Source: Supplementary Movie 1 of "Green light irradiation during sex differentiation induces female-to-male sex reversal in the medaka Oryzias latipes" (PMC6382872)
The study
The authors rear medaka fish (Oryzias latipes, inbred Hd-rRII1 strain) under white or green LED light from hatching to 60 days, and test whether light of a particular wavelength affects sex differentiation. Genotypic sex is read from body colour (white = XX, orange-red = XY) and from PCR for dmy, the sex-determining gene on the Y chromosome; it is compared with fin shape and gonad histology.

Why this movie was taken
It belongs to the functional test of the gonads of white-bodied, dmy-negative (XX) fish from the green LED group. Material was obtained from such fish by abdominal pressure, for microscopy and for artificial insemination around 90 days after hatching. The movie appears to be a single-panel transmitted-light view of this material in fluid; no fluorescent marker is described. Magnification, scale, frame interval, medium and time after collection are not stated. The file's caption is only its number, so the exact fish is not known.

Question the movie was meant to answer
Does the material from these XX fish contain sperm, and if so, are they motile or not?

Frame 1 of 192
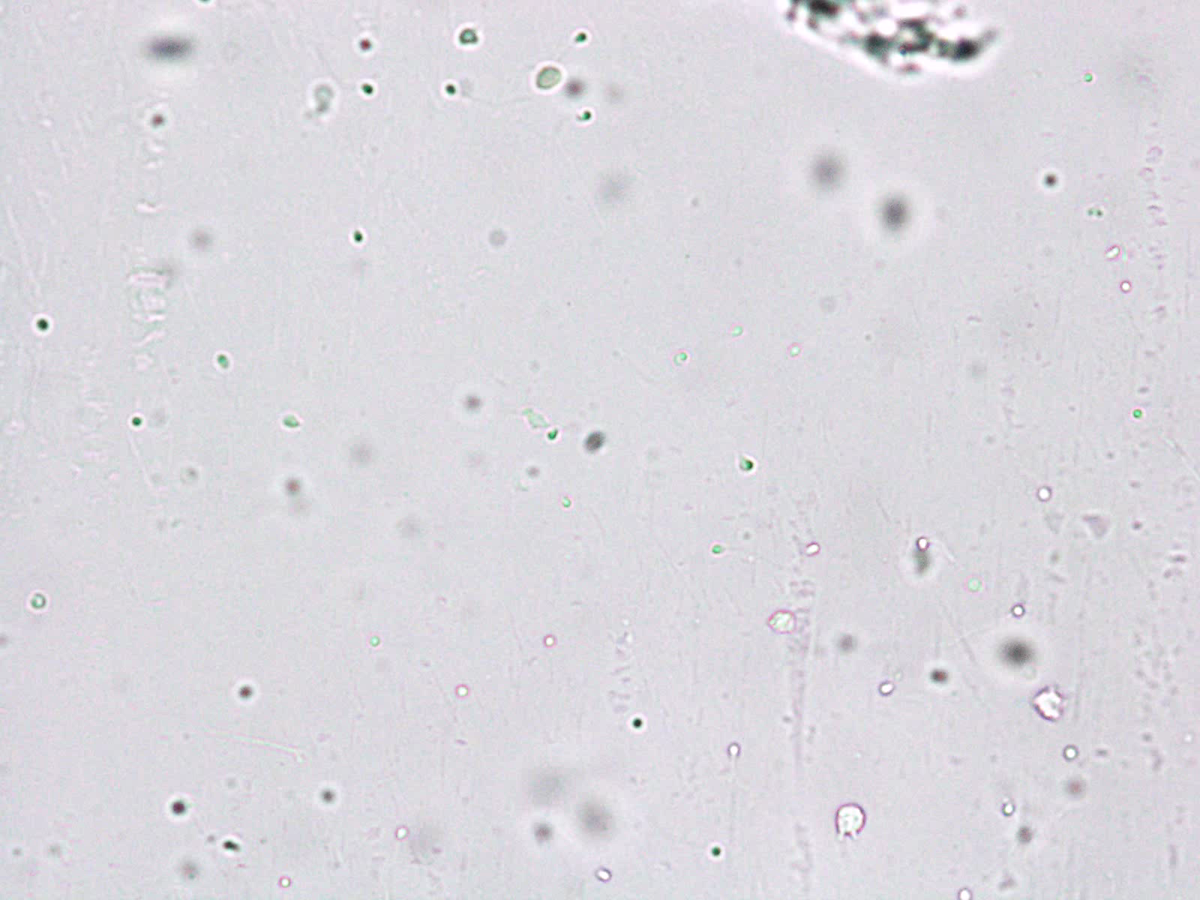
The system is the gonadal product of genetically female (XX) medaka raised under green light. In medaka, dmy on the Y chromosome normally acts in the somatic cells around the germ cells to start testis development; without it, the gonad usually becomes an ovary. Other work shows that XX medaka can still become males with normal fertility, for example after heat, cortisol or oxidative stress at hatching, all of which push the gonad toward the male pathway (PMC9272773). If green light did this, pressing the abdomen could release sperm: small cells with a compact, rounded nucleus, few mitochondria and one long flagellum. In a working sperm, dynein burns ATP to slide the axoneme's microtubules, and the resulting bending waves drive the cell toward the egg's micropyle, the only way into a teleost egg (PMC6334976), whose sperm lack an acrosome.

The fluid already holds many small, round, separate bodies of similar size, as expected of sperm heads, and a few seem to carry a fine thread that is probably a flagellum. Their differing contrast mostly reflects depth of focus. Larger, irregular bodies and a dark clump are probably other cells or tissue debris, so not every particle can be counted as sperm. This makes sperm likely, but one still frame cannot show whether the flagella beat; that needs heads moving independently of one another and of any fluid drift.

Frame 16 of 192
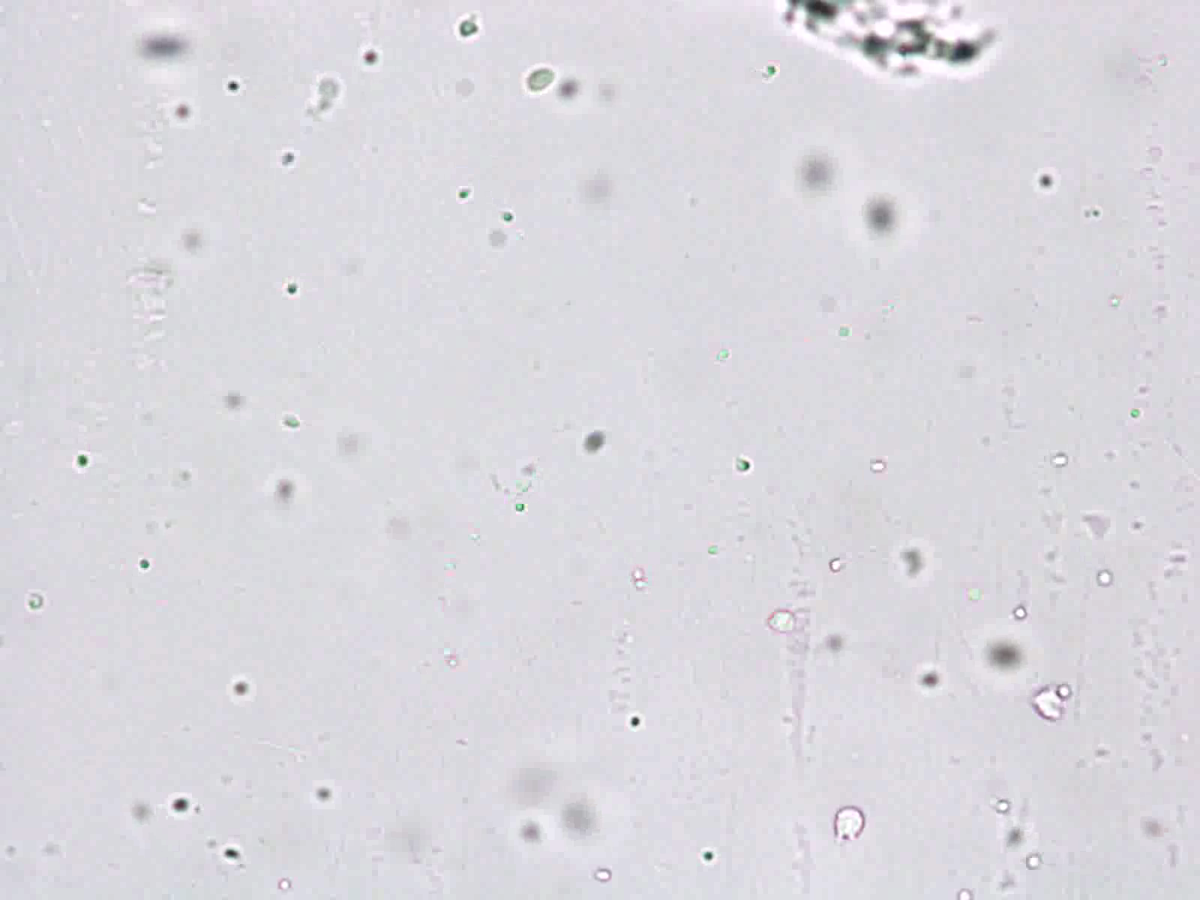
Many of these cells are swimming, so the XX fish has released motile sperm. Small heads travel in different directions over the same interval: one crosses the field on a gently curved, steady path, while others take headings of their own. The large round cells and the clump stay almost still, and most out-of-focus bodies shift only slightly and together. One blurred head, however, crosses a long, nearly straight stretch at steady speed, so some sperm also swim above or below the focal plane. Fluid drift or Brownian motion could not send neighbouring particles of similar size along such long, separate paths, so the cells must be generating their own thrust, almost certainly by dynein-driven beating of the flagellum. The beat itself is not resolved here, though thin threads trail from some heads.

Not every sperm-like cell moves. A few heads, including one that appears to carry a tail, hold their position and may be stuck to the glass, immotile or dead. Sustained swimming implies a supply of ATP and a working axoneme, so spermatogenesis probably ran to completion without dmy. Fertilizing ability still needs the insemination test.

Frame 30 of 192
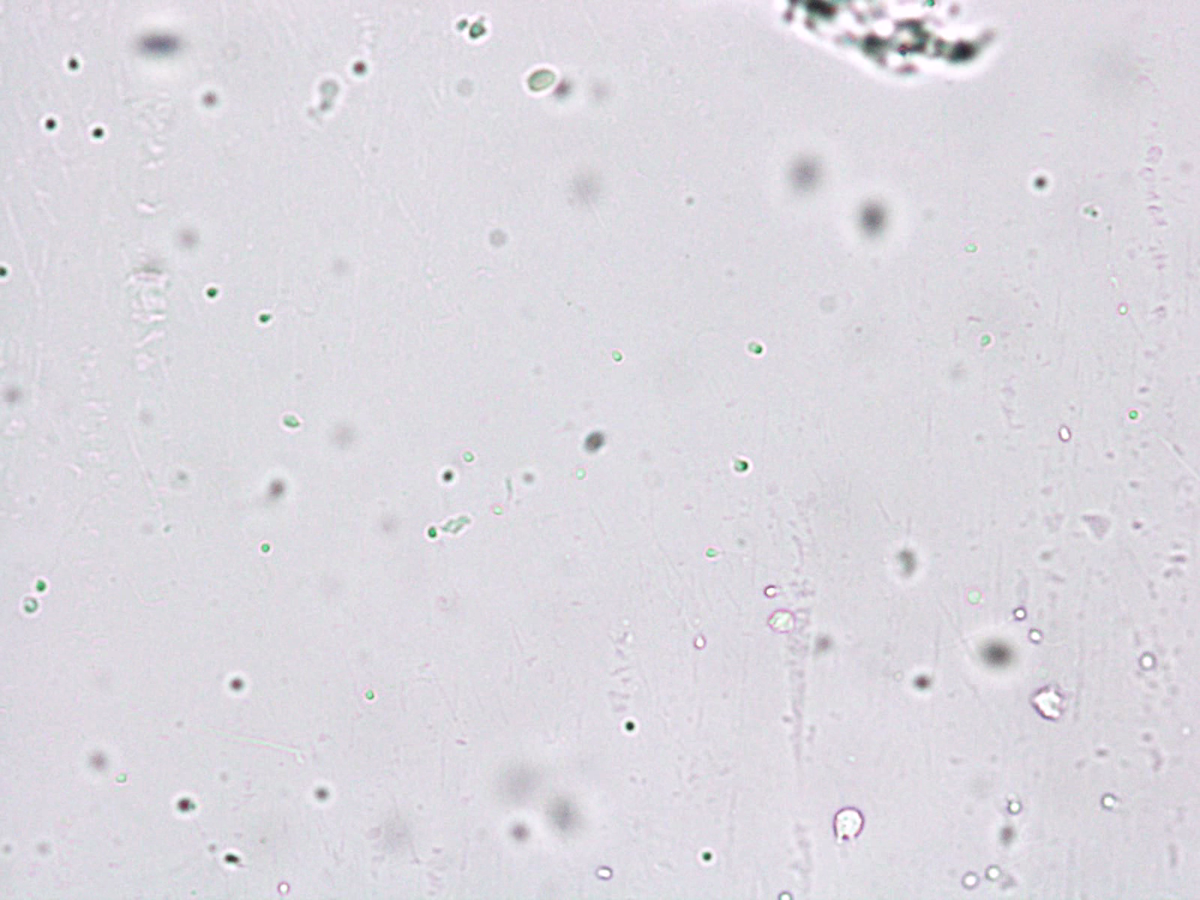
Individual sperm keep swimming at their own speed and heading, which strengthens the case for self-propulsion. Two heads approach from opposite sides, pass close together and continue without stopping, which a shared current could not produce. Elsewhere, two heads travel the same general way, one covering about three times the distance of the other, while nearby cells go in other directions. The paths are smooth and nearly straight or gently curved, so the flagella are probably beating regularly. Speed differences may reflect ATP supply, axoneme quality or friction with the glass. One head appears to drag an irregular fragment, possibly snagged on its tail.

The blurred swimmer carries on at unchanged speed, and another out-of-focus head also makes headway, so sperm are working at several depths of the fluid; the remaining blurred bodies only drift. Several heads, including the tailed one, remain in place, so the sample still mixes motile and non-progressing cells.

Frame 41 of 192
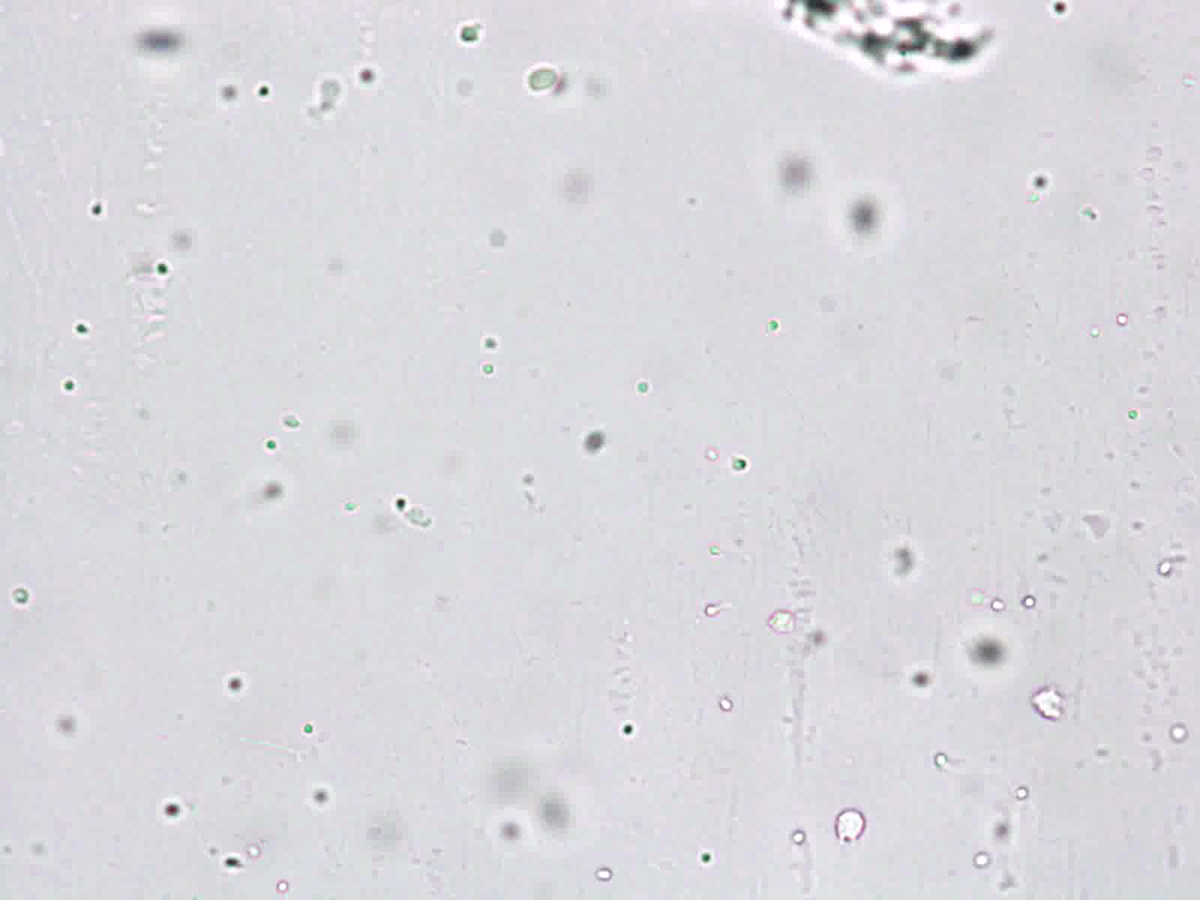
The sperm keep swimming, and one now shows the expected layout of head in front and flagellum behind. Its head advances while a short, thin thread trails opposite to its heading, consistent with bending waves pushing from the rear, although the beat itself is still unresolved. Two neighbouring sperm head roughly the same way, but the faster overtakes the slower and covers nearly 3.5 times its distance. In the same region others head the opposite way, straight across, or along a curved arc. A mild curve probably reflects asymmetric beating or drag from the nearby glass.

A swimming sperm also runs into a head that had been stationary since the start. The two stay side by side for several frames, turn round each other and begin to separate, and the formerly still head is now displaced against the background drift. A push from the visitor is likely, so at least this cell was only loosely held.

The sperm with the attached fragment progresses slowly, its path bending, and the fragment swings round to stay behind it. This supports real towing, with the extra drag probably limiting speed. Several heads, including the earlier tailed one, still do not progress. Motility is therefore sustained in many of these XX-derived cells, but not in all.

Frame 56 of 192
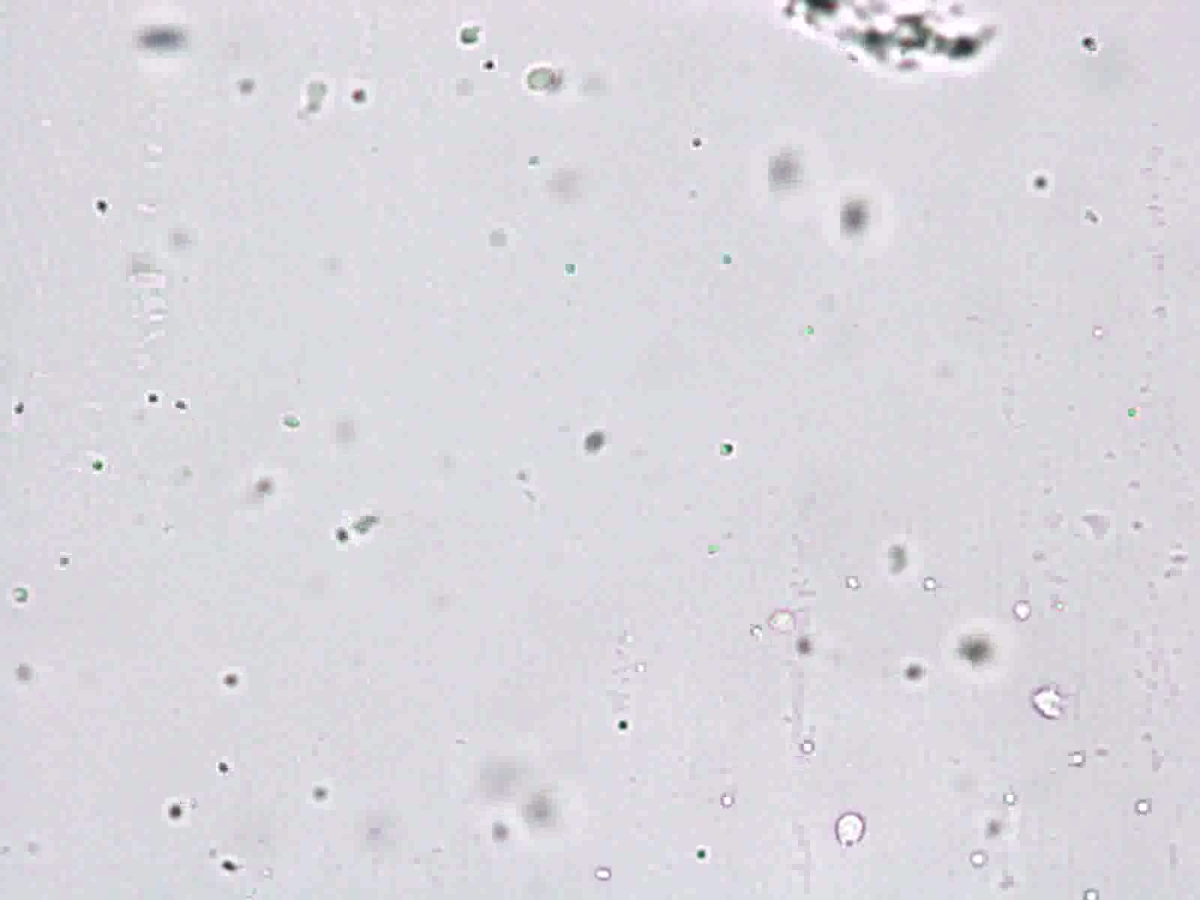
The XX-derived sperm keep generating steady thrust, each against the same slight background flow. Suspended out-of-focus bodies drift together a short way in one direction, while the round cells probably resting on the glass stay put. One sperm swims against this drift on a nearly straight path at almost constant speed, covering about twenty times the drift distance, as expected of a regularly beating flagellum with a continuing ATP supply. At the left of the field, another swims across the drift toward a slower, out-of-focus sperm that comes the other way at about two-fifths of its speed. Another sperm crosses on an oblique course, its head changing contrast as it probably changes depth, whereas a neighbour only creeps and bends its path.

The head that was pushed aside has moved on by about three head widths from its old place and come to rest again. The sperm showing its trailing thread earlier has kept swimming head-first. The fragment-towing one also advances, its load swinging from side to side behind the head, probably because beat forces and drag keep reorienting the pair. The earlier tailed sperm and several other heads merely drift or hold still, so motility remains mixed.

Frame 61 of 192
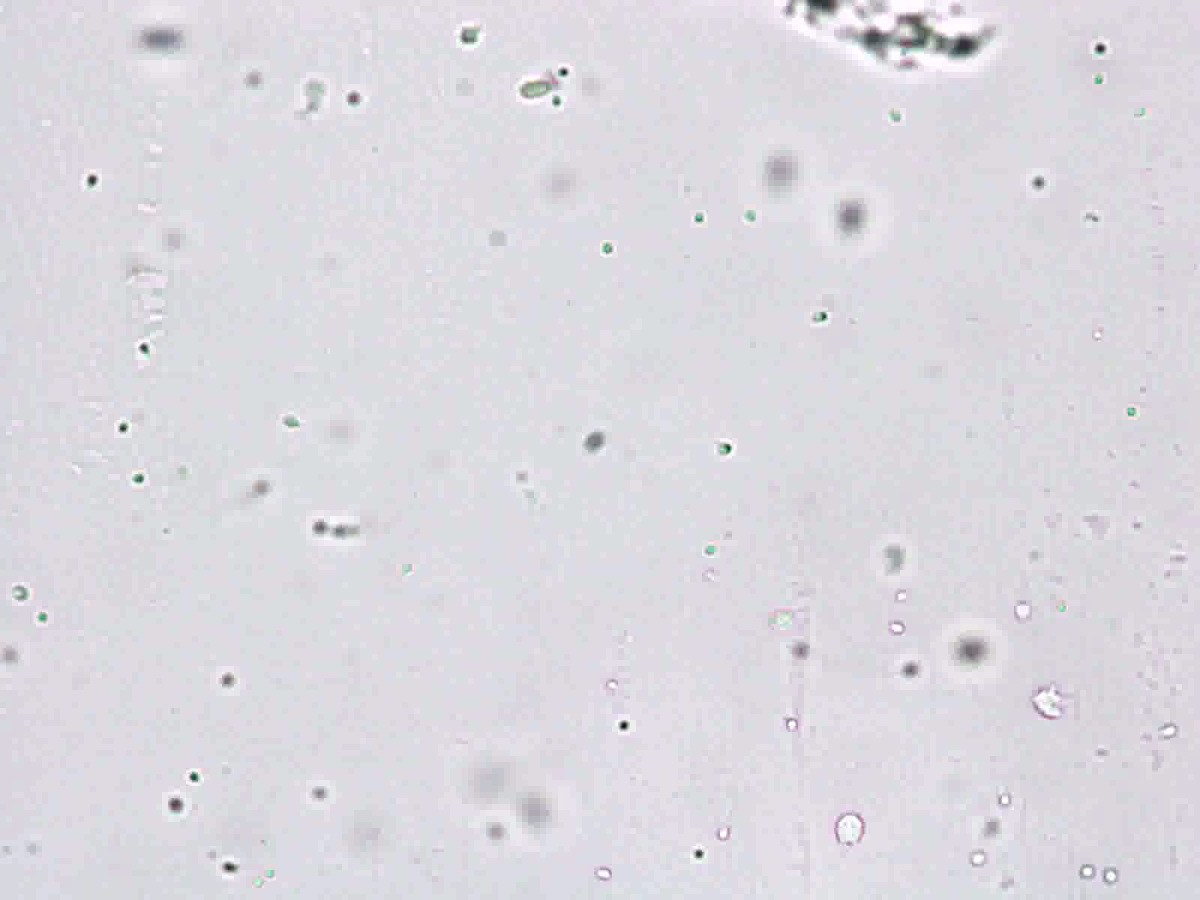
The XX-derived sperm continue to steer as independent swimmers, without any shared response that would suggest chemotaxis or a change in flow. Two neighbours that start side by side diverge, one curving toward a third sperm that is swimming the opposite way, the other turning off at a steep angle and covering more ground.

The fragment-towing sperm gives the best hint of its beat so far: its load tilts to one side and then the other in almost every successive view while the head rocks and gains little ground. This fits thrust from an alternately bending flagellum, although the frame rate may miss faster beats.

Two other sperm converge on a larger round cell, which now looks elongated. It is probably a flattened cell tipped by fluid motion or contact, rather than truly changing shape. The tailed sperm and several other heads still make no progress.

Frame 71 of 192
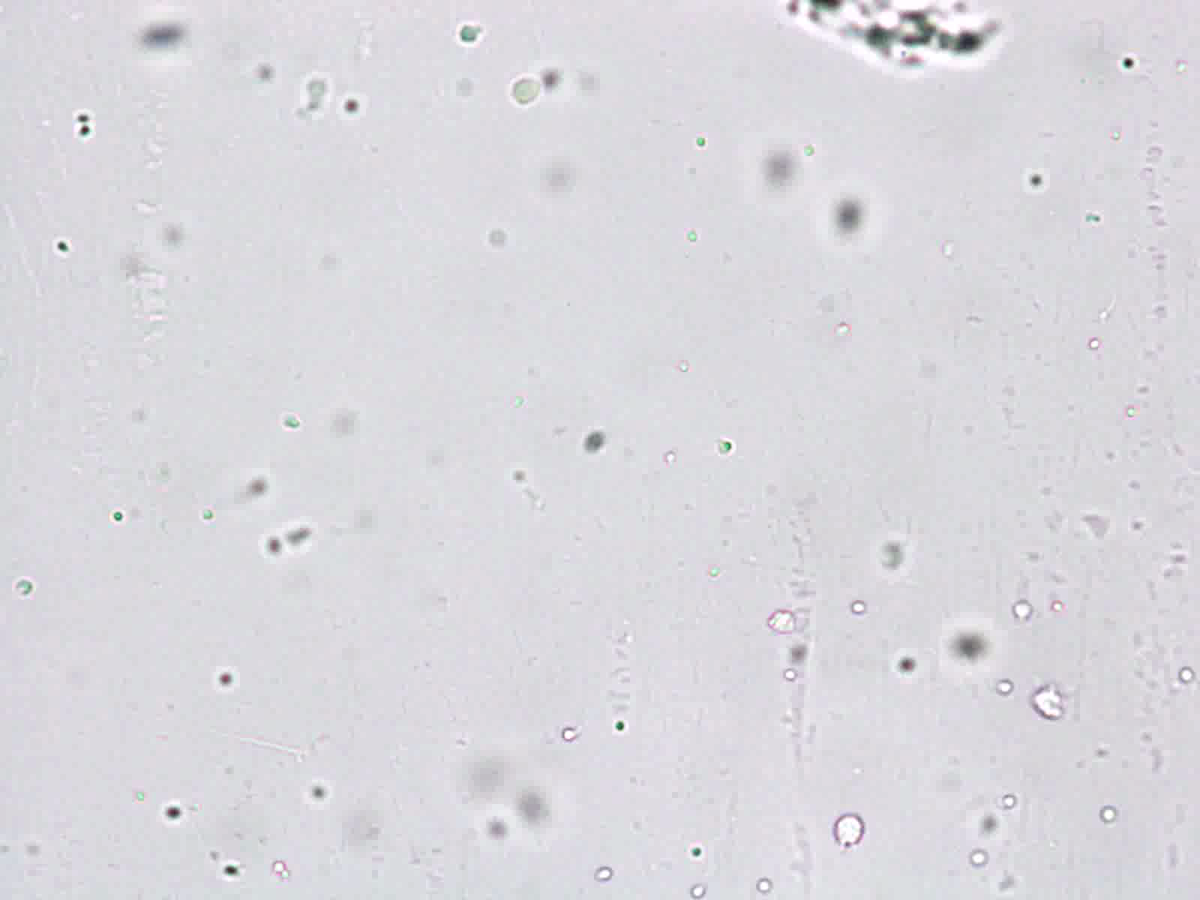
The XX-derived sperm still hold their own headings, now clearest in three close neighbours. One swims off on an almost straight line at steady speed, its neighbour swings the opposite way round a pronounced bend, and the third keeps an oblique course. Two others meet head-on, the faster covering about three times the slower one's ground, with no visible turning toward each other beforehand. The encounter therefore needs only independent flagellar thrust, not attraction.

The large round cell is circular again right after a sperm swims away beside it, and it now lies about half its width from where it was before the two sperm reached it. The quick recovery of outline supports a flat cell tipped edge-on, perhaps a red blood cell, and the lasting displacement suggests that swimming sperm can push objects larger than their heads.

The fragment-towing sperm advances at roughly a third of the straight swimmer's speed. Its tilt reverses in almost every successive frame, so the head and load probably rock or roll with the flagellar beat. In mouse sperm, rolling is tied to the beat frequency (PMC4354980). Because the swing is as fast as the frames can follow, its true rate could be higher still. The earlier tailed sperm remains non-progressing.

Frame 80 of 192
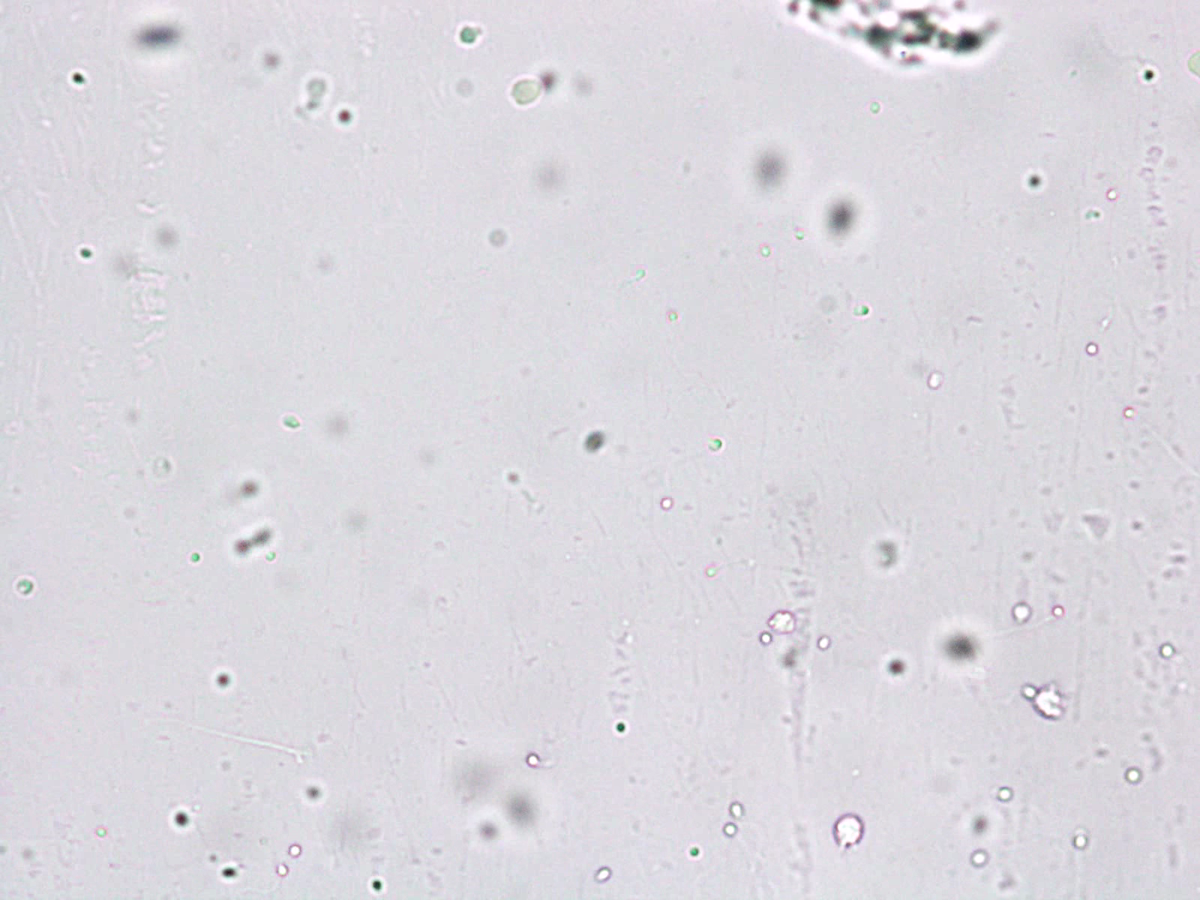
The XX-derived sperm still include both propelling cells and cells whose flagella are not driving them forward, and the two states now differ in tail shape. Two heads that are not progressing carry long, thin threads, many head-lengths long, one straight and one gently curved, visible partly because this view is sharper. The straight one belongs to the head that a passing sperm displaced earlier: the thread pointed the same way before that move and has come along with the head. Both are therefore flagella rather than marks on the glass, and neither shows travelling bends: the axoneme was built, but dynein is probably idle or out of ATP.

Meanwhile, two close neighbours swim apart in opposite directions, one covering about three times the other's distance. A sperm that swims up to an irregular bright body stops against it about halfway through the interval, probably adhering or pushing in place. Another crosses the blurred, paired body on a steady straight path without deflection, so the two are probably at different depths.

That pair, probably the sperm and its load, advances about five times the background drift. Its tilt still reverses between most successive frames, as expected if the beat drives the rocking, though the true frequency is unresolved.

